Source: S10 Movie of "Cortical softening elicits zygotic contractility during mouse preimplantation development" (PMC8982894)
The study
The authors film mouse embryos during the cleavage stages, look for periodic waves of contraction travelling around the cell cortex, and test whether cell size, the mechanics of the cortex and actin regulators affect them.

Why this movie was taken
It is part of a test of Fmnl3, a formin (a regulator of actin polymerization). mRNA was injected into both cells of 2-cell stage embryos, which were filmed at the 4-cell stage. Left panel: embryo expressing GFP alone (control). Right panel: embryo expressing GFP-Fmnl3. Images are transmitted light (phase contrast); GFP fluorescence is not shown. The arrows are computed, not a stain: particle image velocimetry (PIV) vectors give local movement between two consecutive images, magenta when pointing upward and green when pointing downward. Images are 5 s apart, for just under 10 min; the clock is at top left. Scale bar 20 µm.

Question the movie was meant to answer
Does expressing GFP-Fmnl3 change the movements of the cells at the 4-cell stage, compared with GFP alone, and if so how?

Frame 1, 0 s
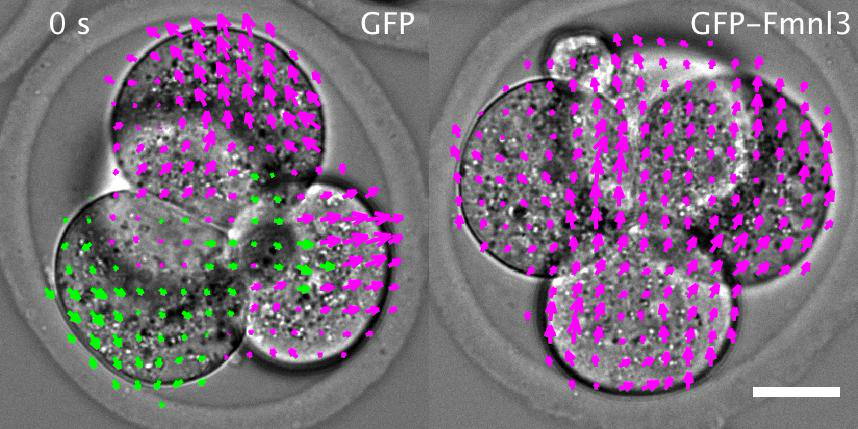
Each embryo is at the 4-cell stage, with large round blastomeres held inside the zona pellucida; some cells overlap, so not all four stand out in either embryo. Beneath each blastomere's membrane lies a cortex of actin filaments and myosin II that sets surface tension. In mouse embryos, other work shows that this cortex can contract periodically, with waves travelling around the cell in a minute or two. Formins such as Fmnl3 promote the growth of unbranched actin filaments, so extra Fmnl3 could change cortical stiffness or tension, and the experiment asks whether that alters these movements.

For now the blastomeres are rounded, with narrow contacts and deep clefts between them, as expected before compaction, and none shows a cleavage furrow. In the GFP control, cells move differently from one another: the vectors point largely outward in three directions, which could reflect local cortical deformation. In the GFP-Fmnl3 embryo, nearly all vectors point the same way across neighbouring cells and the small cell beside them, probably a polar body. That coherence suggests whole-embryo drift more than independent cell contractions. One 5 s interval cannot reveal a wave or its period, so a difference in contractility has yet to be shown.

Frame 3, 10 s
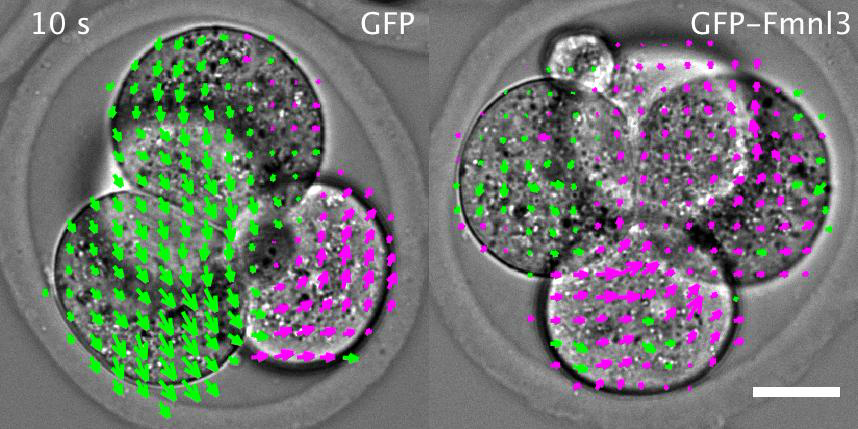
In the GFP control, two blastomeres have changed how they move. The upper cell, which had been moving outward, now moves back toward its neighbour over much of its area, while the lower-left cell moves faster, most strongly through its interior and toward its free lower surface. The right-hand cell curves the opposite way. Part of this resembles a slight turn of the whole embryo, but speeds differ within each cell, so cells are probably deforming too. A reversal within seconds would fit alternating cortical contraction and relaxation by actomyosin, which displaces the cytoplasm, though one reversal is not a rhythm.

In the GFP-Fmnl3 embryo, the shared motion has largely died away, which supports drift as its cause. Most cells now barely move, but the lower blastomere shows sideways movement, so it is not motionless. Outlines hardly change in either embryo. The control looks livelier for now, but this does not yet establish an effect of Fmnl3.

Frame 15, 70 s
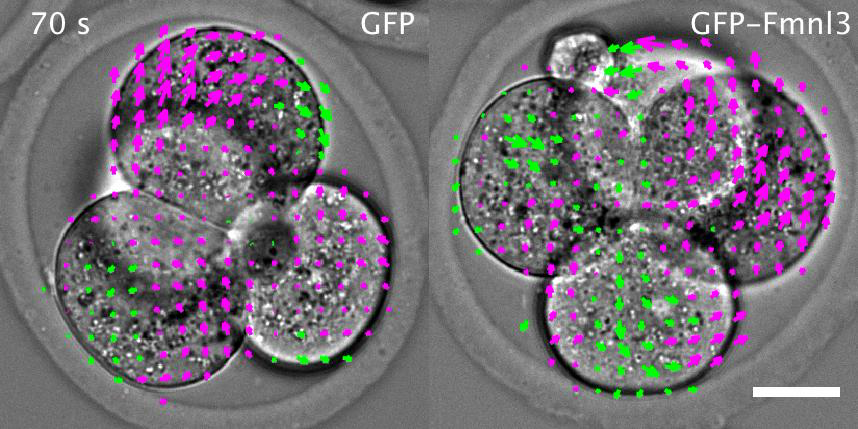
In the GFP control, the upper blastomere has come close to a full back-and-forth cycle. It kept moving inward until about 40 s, changed direction in different regions near 50 s, and by 70 s its outer part moves outward again, as at the start. The lower-left cell also reversed, its movement passing from its free flank to its interior, and has now quietened. Such staggered changes within and between cells cannot be drift alone. They fit a zone of actomyosin contraction travelling along the cortex and pushing cytoplasm ahead of it, with a period probably a little over a minute, though one cycle cannot establish it. The right-hand cell stays weaker.

The GFP-Fmnl3 embryo is also active: its lower cell moved sideways one way, then the other, and then back. Its right cell kept moving upward from 40 to 70 s, while the left cell moved briefly at 20-30 s and then little. Extra Fmnl3 has therefore not abolished movement, and the control's liveliness at 10 s overstated the contrast. Whether the formin weakens the rhythm remains open.

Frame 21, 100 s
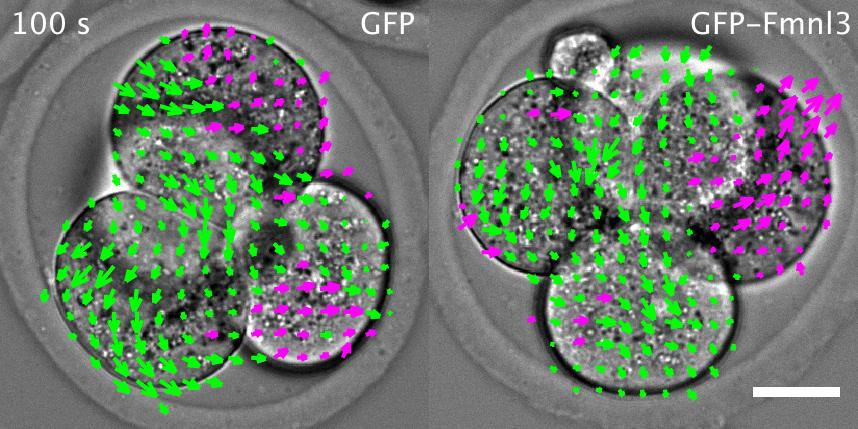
In the GFP control, the upper blastomere begins a second swing. Its contents move outward until about 80-85 s, tilting toward one flank, then sweep across to the opposite flank near 90 s, and by 100 s the first flank moves inward toward the neighbours. The direction thus swings one way and then back rather than turning steadily, so a wave along the actomyosin cortex and successive squeezes of opposite flanks both remain possible. With outward movement still strong at 80 s, the period is probably longer than a minute. The lower-left cell pushes toward its free surface at 80 s, quietens, then surges again at 100 s, while the right-hand cell now moves outward. Neighbours partly share these motions, so contacts may transmit force, or the embryo may shift slightly.

The GFP-Fmnl3 embryo is similarly busy. Its lower cell moves opposite ways at 70 and 80 s, then back, and its right cell ends moving outward. These motions span whole cells and neighbours. Their reversals look less orderly, but the vectors refresh only about every 10 s in both embryos, so weakened periodicity remains unproven.

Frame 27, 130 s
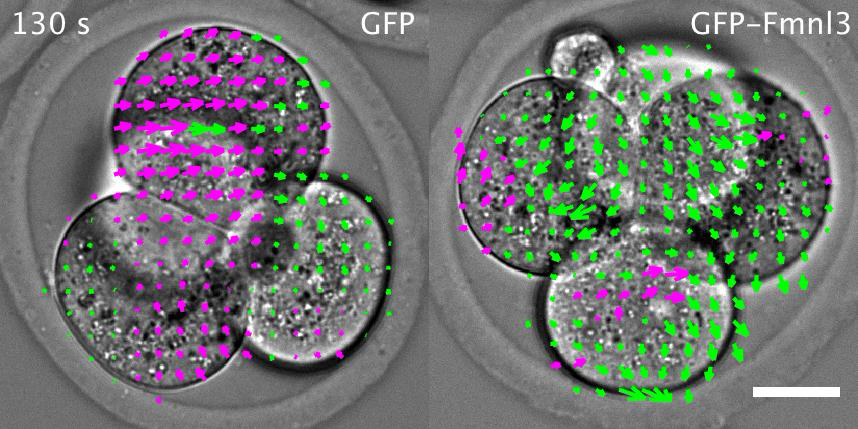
In the GFP control, activity passes between blastomeres rather than rising everywhere at once. The lower-left cell's surge swings from one flank toward the other by 110 s and is nearly gone by 120 s, just as the right-hand cell pushes strongly outward along its free side. By 130 s that cell is quiet, while the upper cell, after pushing outward and then inward, sweeps sideways. The turning direction fits contractile waves travelling around each actomyosin cortex, with neighbours out of phase, and the right-hand cell is no longer weak.

In the GFP-Fmnl3 embryo, left and right cells move in opposite directions while the lower cell moves sideways, as if the embryo turned one way at 100 s and back at 110-120 s. By 130 s this pattern breaks up. Some activity I attributed to cells at 100 s was therefore probably rocking, perhaps driven by uneven contractions. Cell-by-cell waves are harder to follow here, but weakened periodicity remains unproven.

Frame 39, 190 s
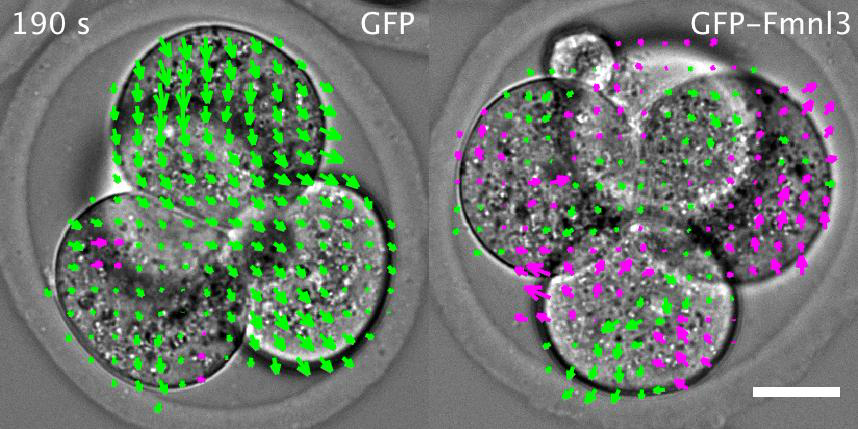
The control blastomeres keep cycling, and their movements now last long enough to follow. The upper GFP cell's sweep toward one flank fades by 140-150 s and returns toward the opposite flank at 160 s; its contents then push outward at 170 s, move sideways again and surge inward at 190 s. The right-hand cell moves toward its upper neighbour from 150 to 180 s, then reverses. Actomyosin contraction travelling around the cortex could produce this. At 190 s the right-hand cell shares the upper cell's direction but the lower-left cell hardly moves, so a shift of the whole embryo can explain little of that surge. The upper cell's strong outward pushes at about 80 and 170 s lie some 90 s apart, so a period near a minute is too short.

In the GFP-Fmnl3 embryo, the left cell moves downward at 140 s, upward at 150 s, downward again at 160 s and upward at 170 s. The lower cell then moves inward briefly at 180 s. Such short-lived reversals suggest less sustained waves, perhaps because formin-built actin alters cortical mechanics, but small jostling of the embryo could also produce them.

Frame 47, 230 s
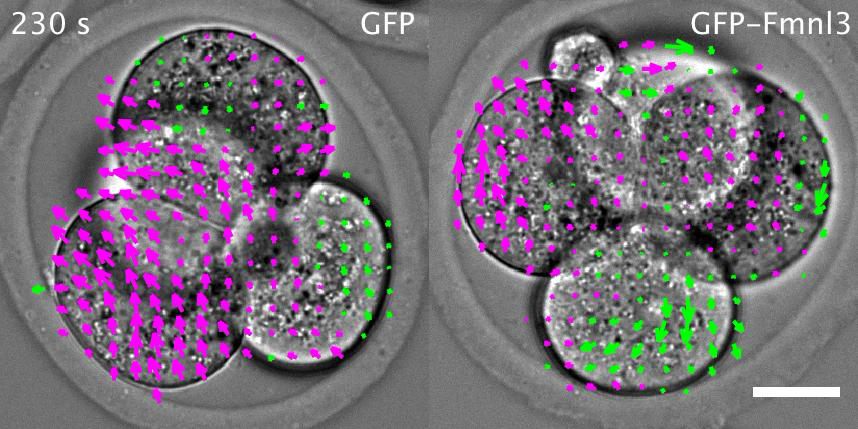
In the GFP control, strong movement passes from one blastomere to the next. The upper cell's inward surge lasts until about 205 s while shifting toward its right-hand neighbour. That neighbour then pushes toward its free lower surface, most strongly at 210-215 s, and before it has quietened the lower-left cell starts moving near its base, and by 230 s surges up its outer flank. The lower-left cell stayed nearly still during the first surge, so drift alone cannot be the cause. Actomyosin contraction displacing cytoplasm in each cell explains this better, and contacts may pass force between cells, though the sequence could be chance.

In the GFP-Fmnl3 embryo, the lower cell moves sideways from 205 to 215 s, joined by a downward shift of the right-hand and overlapping cells. By 225 s both have faded and the left cell moves up and outward, still doing so at 230 s, when part of the lower cell moves outward. Vigorous movement therefore persists with Fmnl3. The shared shift is probably partly embryo motion, and no orderly circuit emerges within a cell, consistent with disturbed waves but not proof.

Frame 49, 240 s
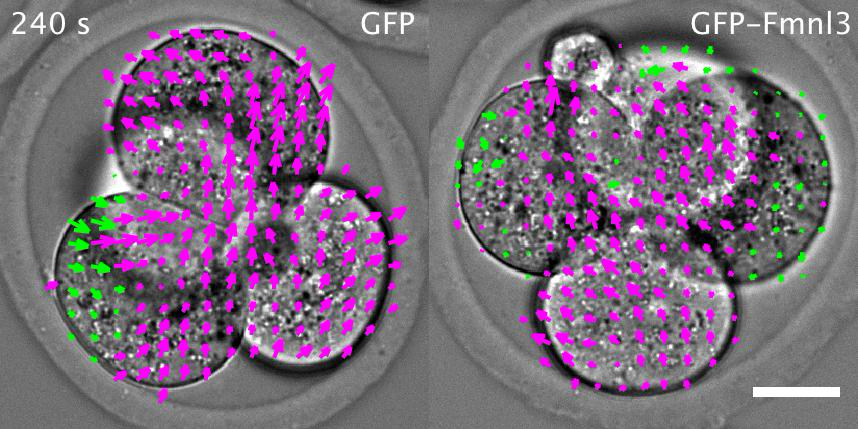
In the GFP control, the outer flank of the lower-left blastomere has reversed. It was surging outward at 230-235 s, and by 240 s it moves inward toward its neighbours while the base still drifts upward. A contractile zone of actomyosin reaching that flank would squeeze it in just this way and displace cytoplasm toward the cell interior. At the same time the upper cell pushes toward its free surface, most strongly on the side nearer the right-hand cell, which itself now moves up and outward. The upward stream crosses cell borders, so contacts may pass on the push or the embryo may shift slightly, but the opposing flank rules out drift alone.

In the GFP-Fmnl3 embryo, the lower cell reverses from outward to inward movement, and the left cell's outward surge ends, with its flank turning weakly inward. Much of the embryo's middle moves together, probably partly as rocking, so disturbed waves remain a possibility rather than a finding.

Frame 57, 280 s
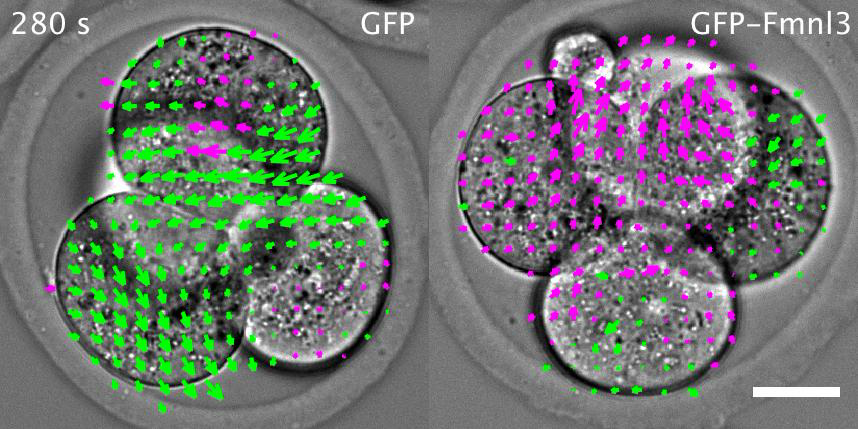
The control's upper blastomere gives its clearest sign yet of a wave travelling around the cell. Its contents push outward at 240-245 s, tilt toward the far flank by 255-265 s, and by 275-280 s the flank beside the right-hand cell drives inward across the cell. The cell's overall flow has turned by only about 75 degrees in 40 s, as it would if an actomyosin contraction moved slowly around the cortex and pushed cytoplasm ahead of it. The right-hand cell turns similarly, so force across contacts or a slight embryo wobble may contribute. The lower-left cell's outer part opposes them at 260 s, nearly stops at 275 s, then surges toward its base, which wobble alone cannot explain.

In the GFP-Fmnl3 embryo, the right cell moves outward at 255 s and reverses by 260 s, and the lower cell splits into opposing halves. The left cell is steadier: it moves up and inward from about 250 s, surges at 275 s and is still moving at 280 s as the overlapping cells move upward. Brief, patchy movements in two cells fit poorly sustained waves, perhaps from altered cortical mechanics, but the left cell shows that longer episodes also occur, and rocking still confuses the comparison.

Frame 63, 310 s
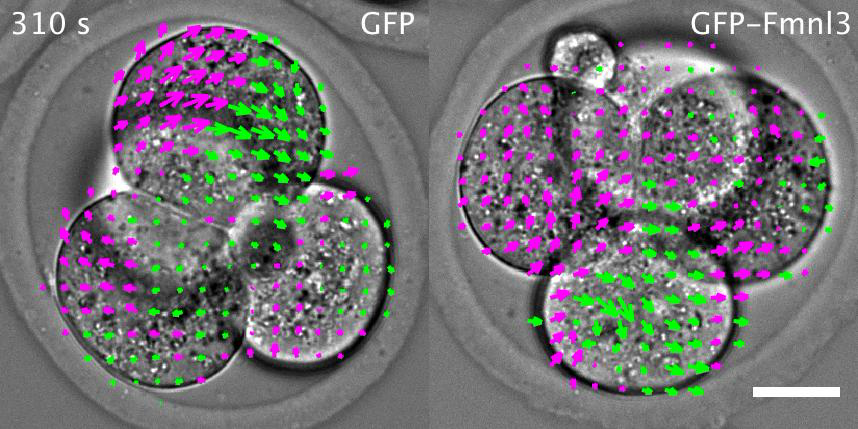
The control's upper blastomere carries on turning as a travelling contraction predicts. Its contents, moving across toward the far flank at 280 s, run inward along the flank beside the right-hand cell by 290 s and inward almost everywhere by 300 s. At 310 s they arc back toward that flank. Since the outward push at 240 s, that is almost three quarters of a turn in 70 s, and most of it came after 270 s; a full turn would take roughly 90 s. The lower-left cell joins the inward flow at 300 s, but at 310 s it moves only weakly and the other way while the upper cell surges, so embryo shift cannot be the main cause.

In the GFP-Fmnl3 embryo, the left and right cells move oppositely at 290 s, probably rocking. The lower cell then moves sideways from 300 to 310 s, one flank drawing in as the other pushes out, consistent with a local cortical squeeze. Contractility with Fmnl3 thus probably persists, but no continued turning appears.

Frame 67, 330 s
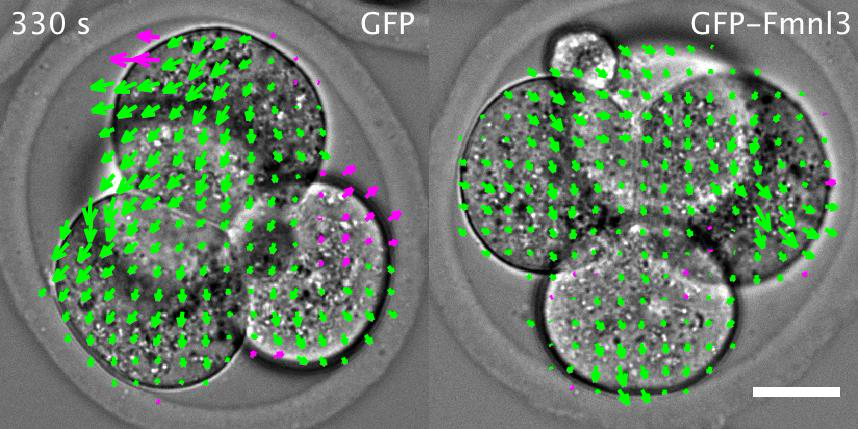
The control's upper blastomere is still deforming in sequence, but its flow no longer turns as I predicted. Its contents stream down the flank beside the right-hand cell at 320 s while the opposite flank is almost still; by 330 s that flank has quietened and the rest moves inward and toward the opposite side. The direction now turns the other way from 240-310 s, and no outward push has returned by 330 s, so my 90 s full turn is not supported. A contraction wave may have changed course, or successive cortical contractions may start at different sites. The lower-left cell surges outward at 320 s, opposing its neighbour, then joins the shared flow, which probably includes some embryo shift.

In the GFP-Fmnl3 embryo, the left and overlapping cells move up at 320 s as the right cell's outer part moves down, and the lower cell divides into opposing flows. By 330 s nearly everything shifts down weakly, suggesting drift, except for a stronger local push in the right cell. Irregular turning in the control also makes "disturbed waves" with Fmnl3 harder to argue from direction alone.

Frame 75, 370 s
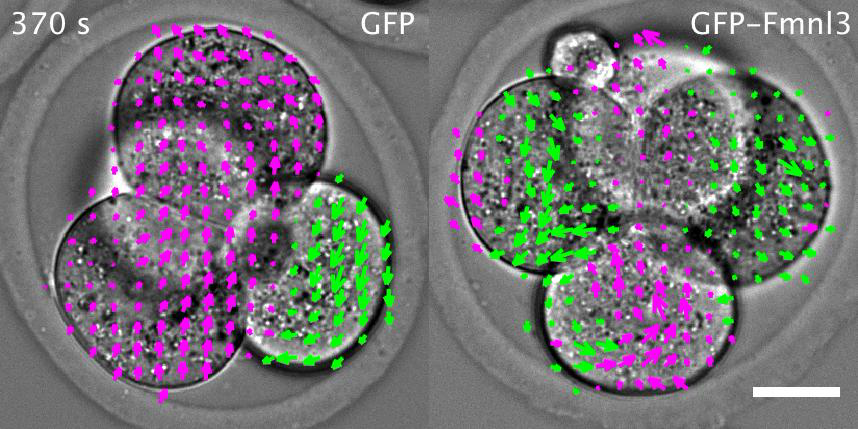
The control's upper blastomere has resumed its turning. Its flow moves inward toward the far flank until about 335 s, across toward the right-hand cell at 345 s, up and outward on that side by 350-355 s, and broadly outward by 370 s. This continues the 240-310 s direction, so the reversal at 330 s was probably a brief interruption of a travelling cortical contraction. The strongest outward push returns about 110 s after the one near 260 s, not far from the roughly 90 s separating the earlier pushes (about 80, 170 and 260 s), so the cycle is fairly regular even though its direction slips. The lower-left cell's outer flank drives inward at 350-355 s, then its flow passes to its interior and base, while the right-hand cell moves oppositely at 365-370 s; whole-embryo shift cannot produce both.

In the GFP-Fmnl3 embryo, the lower cell sweeps sideways at 350-355 s, and a strong stream through the right and overlapping cells at 365 s has left the overlapping cells by 370 s and changed direction in the right cell. Curved flows then appear within the left and lower cells, with the left cell's flanks moving oppositely. Fmnl3 cells thus still deform locally, probably by actomyosin contraction, but sustained travel around a cell remains unseen.

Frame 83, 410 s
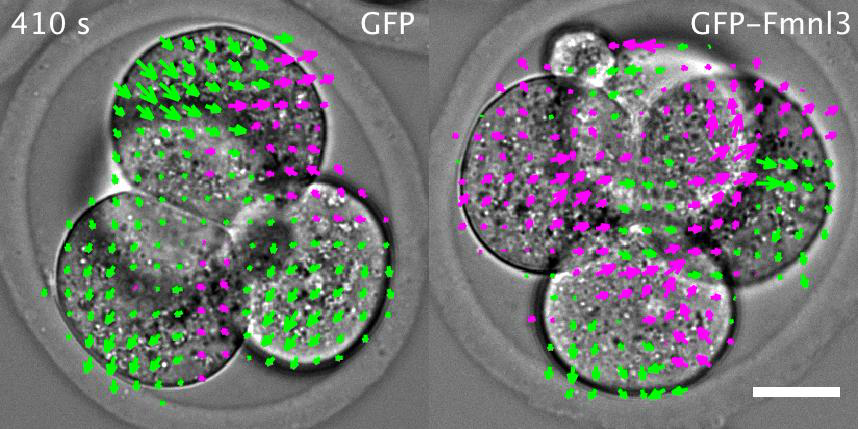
The control's upper blastomere now turns without interruption, as a travelling cortical contraction would predict. Its contents push outward at 370 s, tilt toward the far flank by 385 s and sweep toward it at 390 s. By 405 s the flank beside the right-hand cell draws inward, and at 410 s the far flank drives inward and across. That is about 0.6 of a turn in 40 s, faster than the even pace of a 90-110 s cycle would give, so the wave speeds up and slows down within a cycle. The lower-left cell's flow turns the opposite way up to 390 s, from inward and upward to across toward the right-hand cell, and moves outward at 410 s. At 390 s the three cells together resemble a whole-embryo rotation, but the lower-left cell's base is nearly still, so cells also deform.

In the GFP-Fmnl3 embryo, the left cell's downward movement passes from its inner side to its outer flank by 385 s, perhaps brief wave travel, but much of the embryo quietens by 390-400 s. Patchy flows return at 405-410 s, splitting the lower cell. Contractility probably persists in shorter episodes, though the shared sideways movement at 410 s suggests drift too.

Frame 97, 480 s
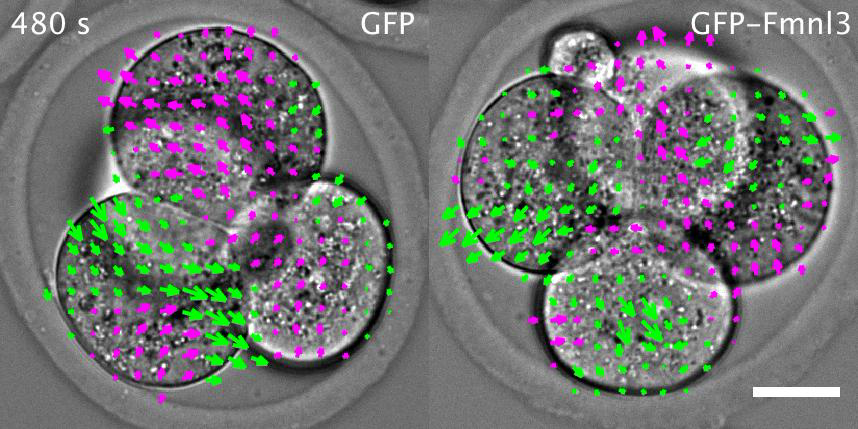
The control's upper blastomere keeps contracting strongly, but its turning breaks again. Its contents sweep toward the right-hand cell's side by 420 s, completing about 0.6 of a turn in 50 s. They then weaken, move inward by 445 s and split at 455 s, the far flank rising as the near flank descends. By 465-480 s nearly the whole cell streams toward the far flank and partly outward. A travelling actomyosin contraction may have reversed, or a new one may have started elsewhere; even so, this weak outward phase comes about 100 s after the push at 370 s, so the rhythm is kept while the direction slips. The right-hand cell pushes up and outward from about 420 to 455 s, pauses, moves again at 470 s and then quietens, as the lower-left cell's outer flank drives inward and its contents surge toward that neighbour at 480 s.

In the GFP-Fmnl3 embryo, the lower cell moves sideways at 420 s and motion is weak by 435 s. At 455 s the left cell moves up while the lower cell moves down, which neither drift nor simple rocking explains. The right cell then pushes outward around 460-470 s, and by 480 s only local surges remain, consistent with contractility persisting in brief episodes.

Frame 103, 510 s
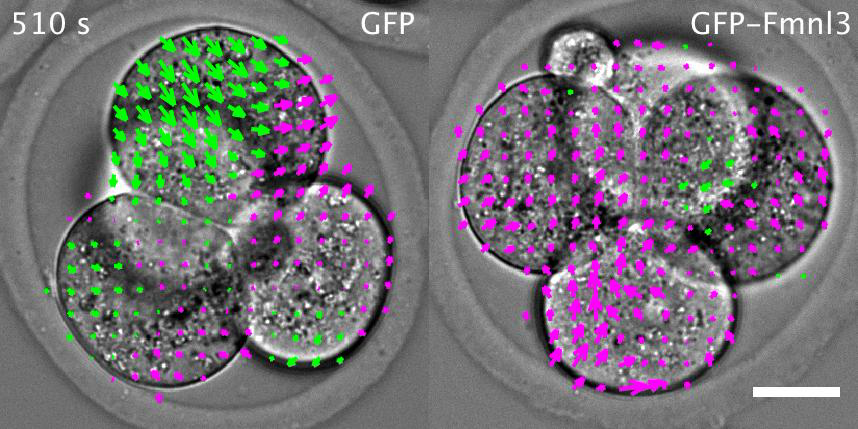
In the GFP control, strong movement passes through all three visible blastomeres in 30 s. The lower-left cell's surge is gone by 490 s, when the right-hand cell drives inward and toward its free lower surface while the upper cell nearly rests. By 500 s the upper cell's far flank pushes inward, and by 510 s its flow curves across and outward on the side near the right-hand cell. The upper cell has thus turned from the far flank, through inward, to the opposite flank in the direction seen at 370-410 s, so the break by 480 s was probably temporary. Travelling cortical contraction, out of phase between neighbours, fits this; the quiet lower-left cell argues against simple drift.

In the GFP-Fmnl3 embryo, the left cell's local surge ends and the right cell's outer part drives inward at 490-495 s, fading by 500 s. At 510 s much of the embryo shifts upward, probably drift, but the lower cell's faster flank suggests a local squeeze too. Contractility persists in brief patches without visible circuits.

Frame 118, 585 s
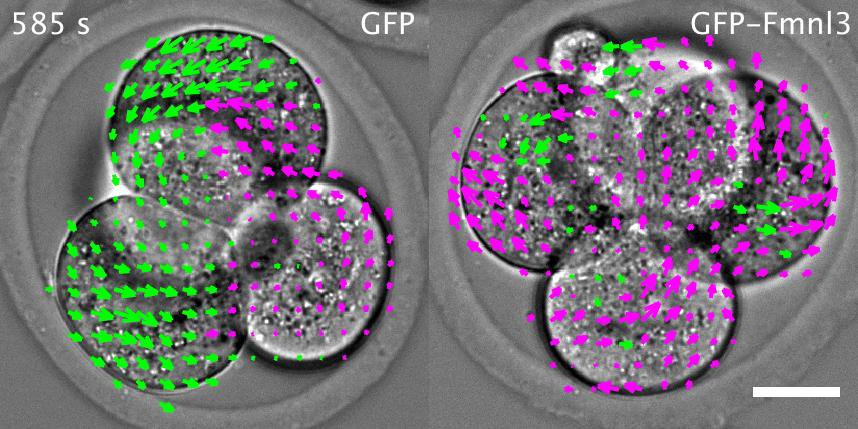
In the GFP control, the upper blastomere keeps turning in its earlier direction. Its contents drive inward at 520 s, push outward on the flank beside the right-hand cell at 535 s, move outward broadly at 540-550 s, and sweep toward the far flank at 560 s. After pausing at 570 s, they curve inward there by 585 s: roughly three quarters of a turn in 65 s, fitting a travelling actomyosin contraction. The lower-left cell turns from outward at 560 s, down its outer flank, to across its interior by 585 s. The right-hand cell surges toward its upper neighbour at 550 s and fades by 570 s, so the cells remain out of phase.

In the GFP-Fmnl3 embryo, the lower cell sweeps toward its base at 560 s, then moves up and sideways by 570-585 s. That is a swing of about a quarter turn, not a circuit. The left cell is nearly still at 570 s, and by 585 s the left and right cells both move up and outward. Contractility therefore persists with Fmnl3, but whole-cell movement is weaker and changes direction sooner than in the control, probably through altered cortical actin. One embryo per condition, with some rocking, cannot establish lost periodicity.

